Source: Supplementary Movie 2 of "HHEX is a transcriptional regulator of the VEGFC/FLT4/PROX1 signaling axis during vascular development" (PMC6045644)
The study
The authors made zebrafish hhex mutants with TALENs and ask what the transcription factor Hhex does in blood vessel and lymphatic development, with further work in mouse and human endothelial cells.

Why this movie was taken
It follows the trunk vasculature of a living, anaesthetised Tg(kdrl:EGFP); hhex-/- embryo from 32 to 48 hours post fertilization (hpf). Supplementary Movie 1 is the wild-type counterpart. The kdrl:EGFP transgene labels endothelial cells; the single panel is in inverted greyscale, so darker means more EGFP. The embryo was mounted in 0.6% low-melting agarose at 28 °C and imaged on a Zeiss Cell Observer SD microscope. The methods give one image every 30 min, but the file has 54 frames, more than that interval gives over 16 h, so the time per frame is uncertain. No clock, scale bar or labels are visible in the frames supplied.

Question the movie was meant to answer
What do the endothelial cells of the trunk vessels, including those of the posterior cardinal vein, do over this period in a hhex mutant?

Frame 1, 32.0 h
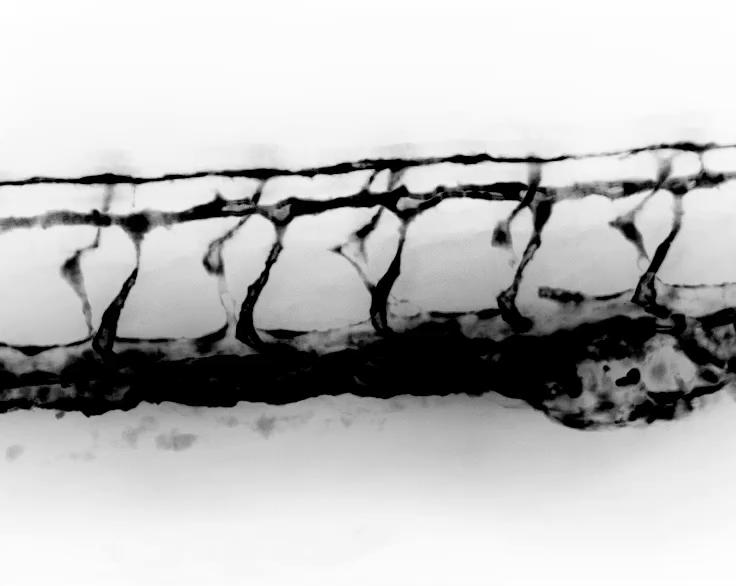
At 32 h the trunk circulation is still half built. The dorsal aorta carries blood tailward and the posterior cardinal vein returns it beneath, while intersegmental vessels climb between the somites to the paired dorsal longitudinal vessels. In wild-type zebrafish, the first intersegmental vessels all sprout from the aorta, so the dorsal vessels have no direct drain until secondary sprouts leave the vein from about 30 to 32 hpf, driven by Vegfc acting through Flt4. Some join intersegmental vessels and turn them into veins, while others reach the horizontal myoseptum as lymphatic precursors, a fate linked to Prox1 (PMC6737902). The movie asks whether venous cells can still sprout and migrate without Hhex.

In this mutant, primary sprouting has already built the scaffold. Intersegmental vessels of both body sides reach two dorsal longitudinal vessels, seen separately because the view is oblique. Several nearer vessels have pale cores between kdrl:EGFP-positive walls, suggesting lumens are opening, whereas their partners remain thin, with angular cell bodies midway. The aorta is a paler band above the strongly labelled vein, which opens into a looser plexus probably marking the start of the tail. I see no unambiguous venous sprout, although EGFP saturation could hide one starting. The short process above the aorta near the plexus has an uncertain origin and is worth following.

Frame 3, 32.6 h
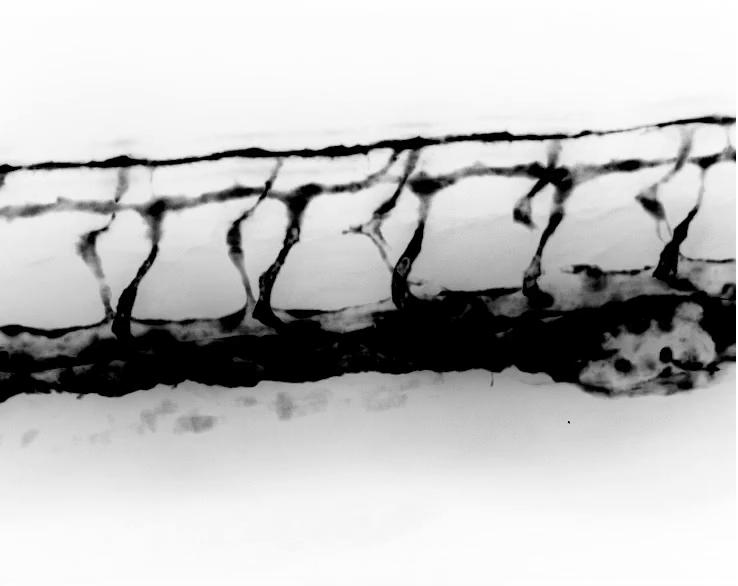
The vessels are remodelling the existing scaffold, and the vein has not yet clearly answered with secondary sprouts. One far-side intersegmental vessel shows this best: its angular cell body has lengthened along the vessel and the faint strand to the aorta is more strongly labelled, probably because endothelial cells are spreading and rearranging along it. Another far-side cell keeps fine side processes, suggesting it still explores its surroundings. The pale core in the nearer dorsal longitudinal vessel is no longer visible, so that lumen may be unstable or poorly pressurised, although a focus shift could also hide it.

The process above the aorta has not climbed, and it joins a line running to the next intersegmental base, so it looks more like aortic roof or a vessel base than a venous sprout. A small process beside another base is now clearer, but its origin is unresolved. In the plexus, dark bodies persist within a more open space, perhaps as tissue pillars between channels.

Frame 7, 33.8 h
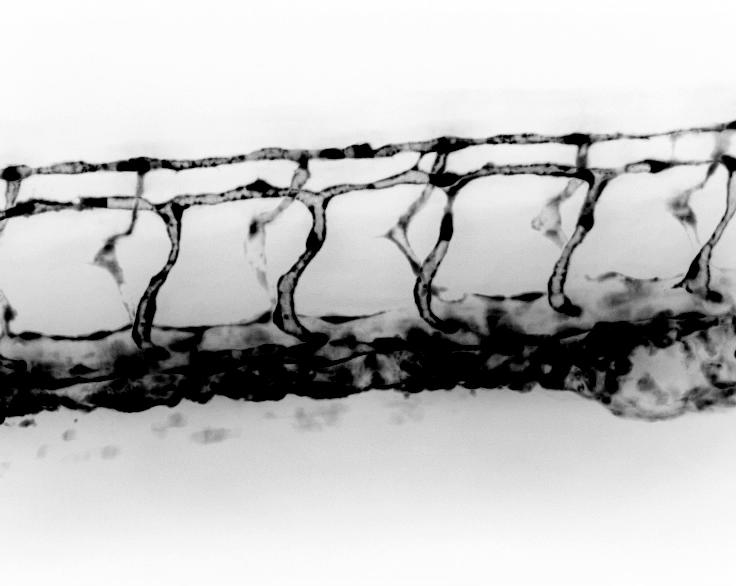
The nearer intersegmental vessels are becoming tubes. Paler cores between two kdrl:EGFP-positive walls appear first near their bases, then extend upward. Both dorsal longitudinal vessels later show similar cores. Endothelial cells are probably joining and widening lumens under pressure from the aorta, though sharper focus and less saturation exaggerate the change dorsally. Solid segments partway up may be cell bodies or stretches not yet opened, so I can't tell whether blood flows through. The dorsal lumen I called possibly unstable was more likely blurred.

One blunt far-side cell hanging from the dorsal vessel develops a pale interior and sends a fine strand toward the aorta, consistent with continued extension or vessel hollowing. The vein also shows pale gaps, but no clear sprout leaves it. The small processes along the aortic roof stay short, and one beside a vessel base comes and goes. Dark bodies in the plexus do not persist as distinct structures, which argues against fixed pillars; some may be loose cells.

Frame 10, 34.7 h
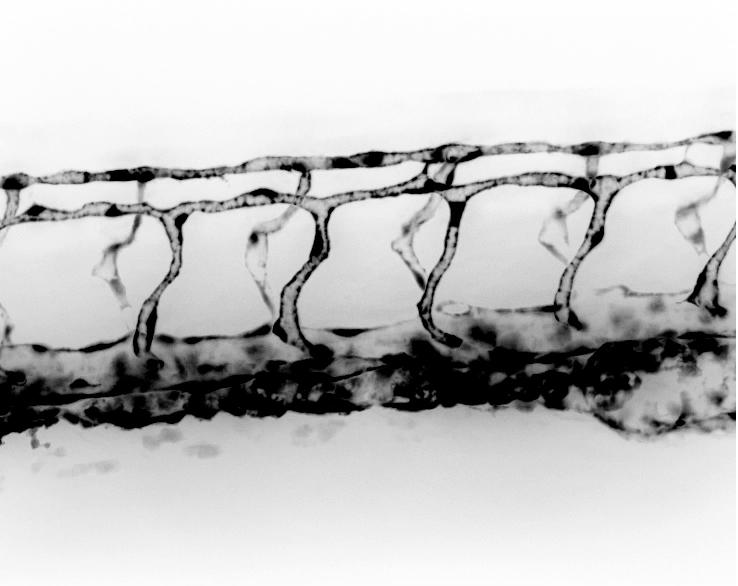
The nearer intersegmental vessels are completing their tubes, and one settles my earlier question about solid segments. In the vessel just ahead of the plexus, a plug filled the full width partway up. It opens over this interval, leaving a labelled bulge, probably a cell body, on one wall with a pale core passing beside it. The next vessel toward the head still has a solid stretch, now just beneath its dorsal junction with open tube below, so its lumen may not yet be continuous. Lumens probably spread as neighbouring cells rearrange and join their spaces under aortic pressure.

Several far-side cells now show thin walls around pale interiors, suggesting hollowing or flattening, while their fine strands toward the aorta fade in and out with focus. The process beside one vessel base closes into a tiny ring on the aortic roof, and the one near the plexus lies flat, so neither is a rising sprout. The vein still sends out no recognisable sprout. The wild-type counterpart already has a labelled limb from vein to intersegmental vessel at 32 h, hollow by about 34 h, so the mutant vein already lags, though saturation here could hide a short sprout.

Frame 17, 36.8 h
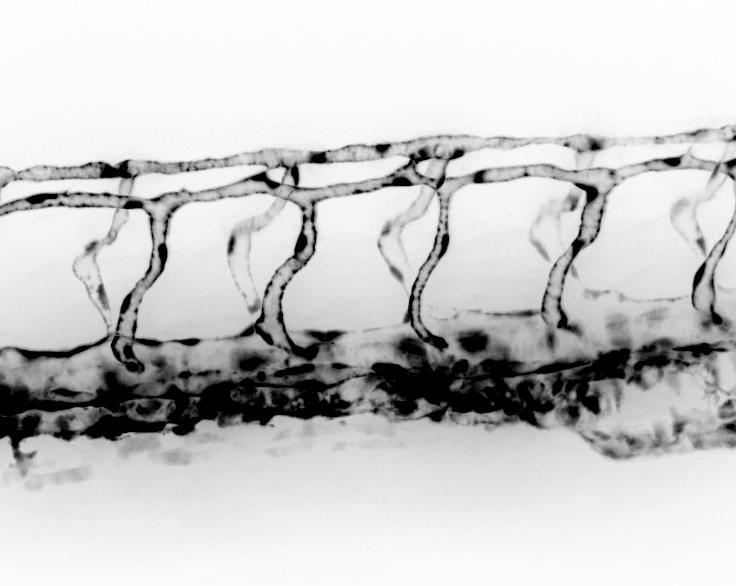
The nearer intersegmental vessels are finishing their lumens, but not steadily. The plug beneath the dorsal junction opens at 35.6 h, yet at the same moment the rest of that vessel, down to its foot, becomes solid. It is open throughout by 35.9 h, with a cell body on one wall. The headward-most vessel narrows from 35.3 h, is partly solid at 35.6 to 35.9 h, and reopens from its base by 36.2 h, while the wider vessel between them stays open. Two narrow tubes closing together suggests a brief fall in shared pressure, with the cell leaving the plug perhaps blocking one of them. The view is blurred at 35.6 h, which exaggerates this. In ccbe1 morphants, which also lack secondary sprouts, some intersegmental lumens collapse and reconnect (PMC6737902).

The far-side partner of the headward-most vessel now runs as two thin walls down to the aortic roof, and its dorsal stretch has acquired a pale core, supporting hollowing. Dorsally, an endothelial cell sends a process that appears to bridge the paired longitudinal vessels, though overlap in projection is possible.

No dorsal sprout is evident from the vein, but a short branched process beneath its headward end lengthens, perhaps a ventral sprout, so the venous cells may not be wholly immobile.

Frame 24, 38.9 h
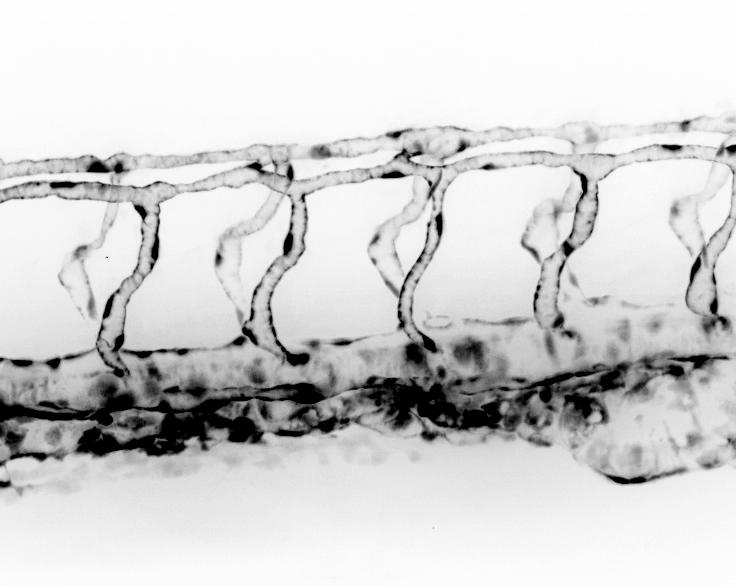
The axial vessels are now enlarging. The aorta has deepened by about half since 33.8 h ahead of the plexus, and the plexus floor moves further still, forming a smoother, strongly labelled wall. Paler gaps open along the vein, leaving separate endothelial clumps. Venous cells are probably spreading and merging channels, although general loss of signal also unmasks gaps that saturation hid. A slender cord with a pale core lengthens along the aorta-vein boundary, parallel to both.

The best candidate for a venous sprout now appears. From about 37.7 h a small rounded body stands on the vein's dorsal edge, below the foot of the third nearer vessel, and by 38.3 h a faint strand crosses the aortic flank nearby. It is short and reaches no intersegmental vessel; an aortic-floor cell would look similar. In the wild-type counterpart, open tubes already join vein to intersegmental vessels by 38.9 h and side shoots extend above the aorta, so secondary sprouting here is absent, stunted or delayed.

The nearer intersegmental lumens stay open. A far-side cell near the plexus inflates into a thin-walled sac, while the headward-most far-side vessel loses its visible link to the aorta, through defocus or the regression also seen without secondary sprouts in ccbe1 morphants (PMC6737902). The possible ventral sprout lengthens further, then slips partly out of view.

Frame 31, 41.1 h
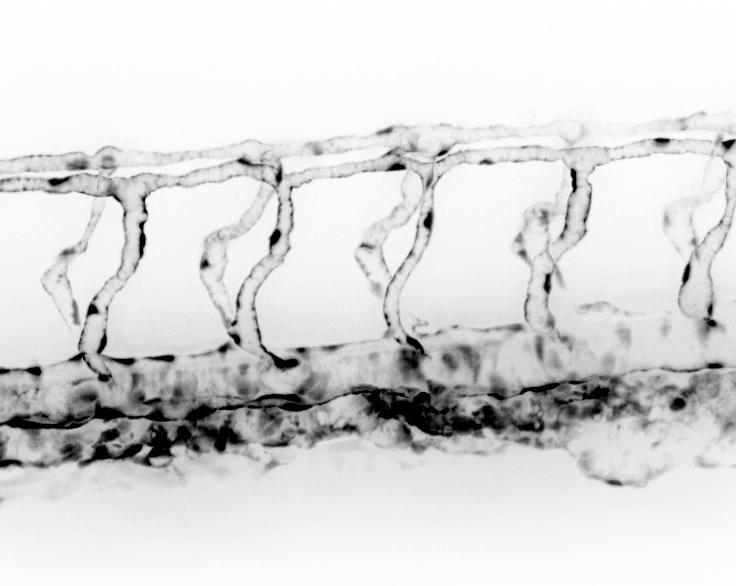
The vein is still remodelling internally without joining any intersegmental vessel. The small rounded body on its dorsal edge, below the third nearer vessel, stays short and climbs no further. By 40.8 h it is back at the vein's edge, so if it was a sprout it has stalled or withdrawn. Labelled clumps rearrange around pale gaps, while the slender cord draws closer to the aorta-vein boundary, weakening any reading of it as a sprout. The feet of the nearer intersegmental vessels stay on the aortic flank. In the wild-type counterpart, venous connections are wide open tubes by now and the vein is mostly clear space, so failed or strongly delayed venous sprouting looks more likely here, although short protrusions could be hidden among the clumps.

Flow through the plexus becomes visible at 39.5 to 40.2 h, when labelled rods and bodies appear in its lumen in single frames, probably kdrl:EGFP-positive cells smeared by movement. From about 40.5 h, its upper part fills with small labelled profiles and the clear pouch is confined to its lower part. Endothelial cells may be subdividing the space, or blood-forming cells accumulating; a focal shift could contribute, since the floor also fades. The inflated far-side sac becomes narrower and crumpled, suggesting its lumen is not stably pressurised.

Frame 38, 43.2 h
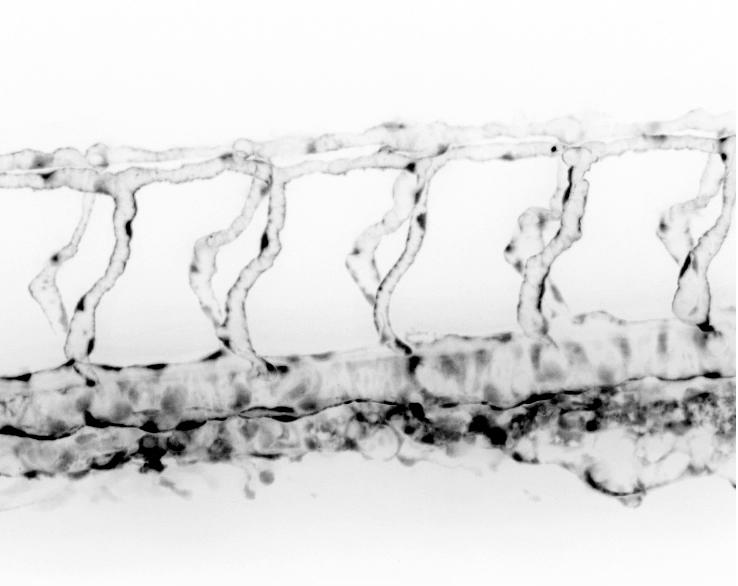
An aortic wall cell, more probably than a venous sprout, now marks the foot of the third nearer intersegmental vessel. By 41.4 h a labelled band links this foot to a venous clump across the aortic flank. It resolves into a dark, curved knot at the foot with paler strands below, still present at 43.2 h. A late secondary sprout could look like this, but the band shows no lumen and a blurred patch already lay there. In the wild-type counterpart, a very similar curved body sits below the foot of an intersegmental vessel that has no visible connection to the vein. No other foot gains such a link.

At 41.4 h a short labelled rod lies in the aorta and others in the vein for one frame only, probably blood-lineage cells in flow. Small stalks and rounded bodies appear below the vein, perhaps ventral sprouts or loose cells. The venous clumps keep rearranging around rounded pale spaces, and the plexus pouch enlarges with fine partitions, favouring subdivision by endothelial walls.

The crumpled far-side sac becomes rounded again and its neighbours' tube walls sharpen, suggesting its collapse was temporary, though improved focus contributes.

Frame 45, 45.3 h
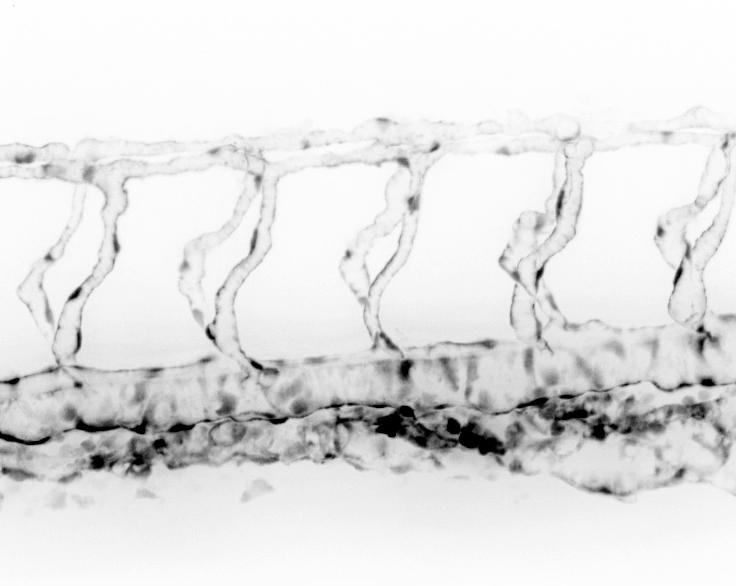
No venous sprout has developed, and the vein is still remodelling within its own bounds. The dark knot near the intersegmental foot stays fixed on the aortic flank and aligns with other stripe-like wall cells. A pale band below it toward the vein persists but neither darkens into a cord nor opens into a tube, as expected of an aortic endothelial cell rather than a sprout. This again fits impaired secondary sprouting without Hhex.

The circulation is visibly carrying labelled cells. A streak crosses the aorta at 44.1 h, and at 44.7 h a rod and a rounded body lie on the aortic floor beside the knot for one frame only, too brief for a sprout. The venous clumps rearrange repeatedly into rounded, strongly labelled bodies. They may be rounding endothelial cells or blood progenitors; kdrl:EGFP alone cannot separate these. The body below the vein flattens into an angular patch without a visible stalk, favouring a loose cell over a ventral sprout.

The far-side vessel near the plexus becomes traceable from its sac, behind its partner, to the raised aortic roof. The process I followed there is therefore probably this vessel's foot. The plexus pouch loses its clearest partitions and broadens, so its channels may be merging again, although focus contributes.

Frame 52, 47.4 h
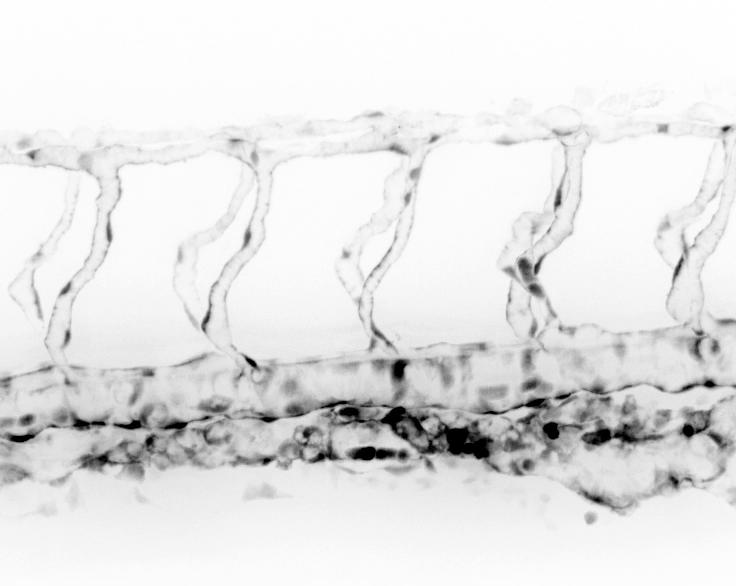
The circulation keeps carrying labelled cells, while the vein still sends no recognisable sprout dorsally. A long streak crosses the aorta at 45.6 h and shorter ones follow at 46.2 to 46.5 h, each gone in the next frame, probably kdrl:EGFP-positive blood-lineage cells swept past during acquisition. By 47.4 h a beaded row lies inside a newly open venous space, perhaps one moving cell caught repeatedly.

On the aortic floor toward the head, a cup-shaped cell and a ring-like profile just beneath it in the vein round up together by 46.2 h, then flatten by 47.4 h. A blood-forming endothelial cell bending out of the aortic floor could look like this, but I see none leave, so ordinary wall cells changing shape remain possible.

Where the paired intersegmental vessels cross near the plexus, a strongly labelled oval appears by 46.8 h, becomes two-lobed, then becomes paler, elongated profiles. A circulating cell lodging and shifting fits its sudden arrival, but a dividing endothelial cell is also possible.

The dark knot keeps its place on the aortic flank, supporting a wall cell. With aortic flow apparent and intersegmental tubes open, gross circulatory failure is an unlikely explanation for the missing venous sprouts; a venous cell defect without Hhex fits better, although hidden short sprouts remain possible.

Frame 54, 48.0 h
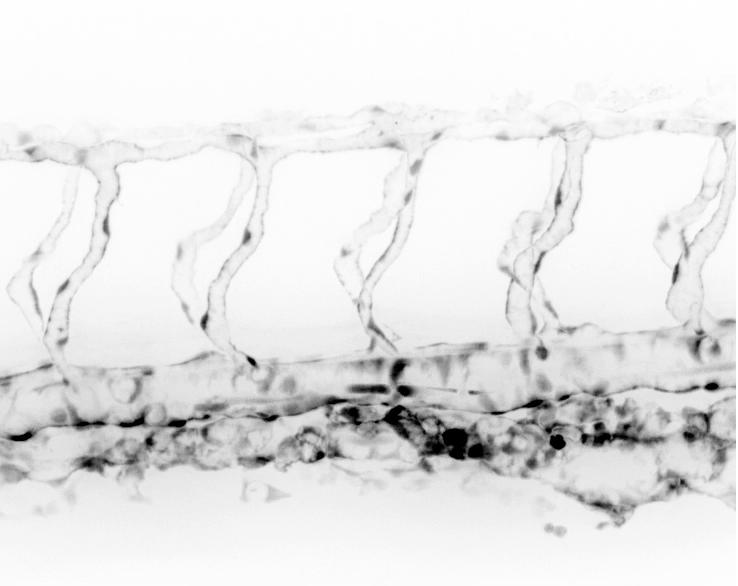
The circulation keeps moving blood-lineage cells, and by 48 h the vein has still sent no recognisable sprout up to the intersegmental vessels or the myoseptum. The two-lobed body at the vessel crossing vanishes by 47.7 h, leaving thin walls, so it was probably a lodged cell that flow released rather than dividing endothelium. The beaded row in the venous space is replaced by one compact cell and then none, again consistent with a moving cell. New axial streaks in the aorta support continuing flow.

The dark knot gains a side lobe at 47.7 h, then curves toward a second body near the aortic floor at 48 h. Each addition is seen in one frame and a streak ends beside the second body, favouring passing or adhering cells against a fixed wall cell. Beneath the plexus, a loose labelled cell elongates into two adjoining bodies. It may be dividing, but two separate loose cells also passed there at 46.5 h, so a pair drifting together is possible.

Overall, the mutant remodels its primary vessels and keeps them open, but no venous cell visibly completes a climb from the vein. In the wild-type counterpart at 48 h, two nearer intersegmental vessels join the vein through open tubes and shoots extend near the myoseptum. The contrast is consistent with a need for Hhex in secondary sprouting.

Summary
At 32 h the aorta-derived intersegmental vessels already reach the dorsal longitudinal vessels, but many are thin or solid. In wild type, these dorsal vessels gain a direct drain when secondary sprouts from the posterior cardinal vein convert some intersegmental vessels to veins (PMC6737902). From 33.8 to 36.8 h the nearer mutant vessels become tubes. Pale cores spread between labelled walls, plugs clear, and two vessels briefly close and reopen around 35.6 h, perhaps through a shared fall in pressure. Far-side vessels hollow later, and one sac-like segment swells, crumples and rounds again between 36.8 and 43.2 h.

Meanwhile the saturated vein resolves into labelled clumps around changing spaces, partly because the signal fades, and the tailward plexus deepens, fills and reopens. Single-frame rods and streaks, first clear in the plexus at 39.5 h and in the aorta at 41.4 h and repeatedly from 44.1 h, suggest labelled blood-lineage cells in flow. Throughout, I saw no venous sprout clearly reach an intersegmental vessel or the myoseptum.

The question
Endothelial cells of the primary vessels hollow, widen and keep a connected network open (34.7 to 48 h), whereas venous cells rearrange within the vein and largely fail to migrate dorsally. Movie 1 makes the contrast plain. In wild type a venous connection exists at 32 h and is hollow by about 34 h, side shoots extend by 38.9 h, and two nearer intersegmental vessels join the vein through open tubes at 48 h; none of the five nearer vessels here does so. The best candidate sprout, a small body on the vein's dorsal edge at 37.7 to 40.5 h, stays short and settles back. The dark knot on the aortic flank from 41.4 h has a wild-type counterpart below an intersegmental vessel without a visible venous connection, so it is probably a wall cell. Early saturation could hide short protrusions. One mutant and one wild-type embryo cannot separate failure from long delay or prove Hhex is the cause; more embryos and rescue are needed.

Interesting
First, the mutant vein stays crowded. In the strip just below the aorta at 45.3 h, strongly labelled material fills about a third of the area, against about a tenth in wild type. The difference is clear in these two embryos, though they may not show exactly the same trunk level. Venous endothelial cells unable to leave, or blood progenitors lodged there, could cause it, and I cannot choose between them. Tracking with runx1 or cmyb reporters and a venous or Prox1 marker would distinguish these fates.

Second, the far-side sac near the plexus repeatedly changes shape while its nearer partner stays open. Its lumen may be poorly connected or lack a venous drain. In ccbe1 morphants, which lack secondary sprouts, a subset of intersegmental vessels also collapse, reconnect or detach from the aorta (PMC6737902), so this may follow from missing sprouts rather than from Hhex directly. Microangiography with a junction marker, in mutants and siblings, would test this.

Third, the aorta ahead of the plexus deepens by about half between 33.8 and about 38 h, then holds nearly steady. It may be dilating, although the two dorsal longitudinal vessels also draw together in the image, so some rolling of the embryo is possible. I am only moderately sure it widens. Measuring diameter and endothelial cell number in cross-section, with siblings and a blood-cell reporter for flow, would test this.

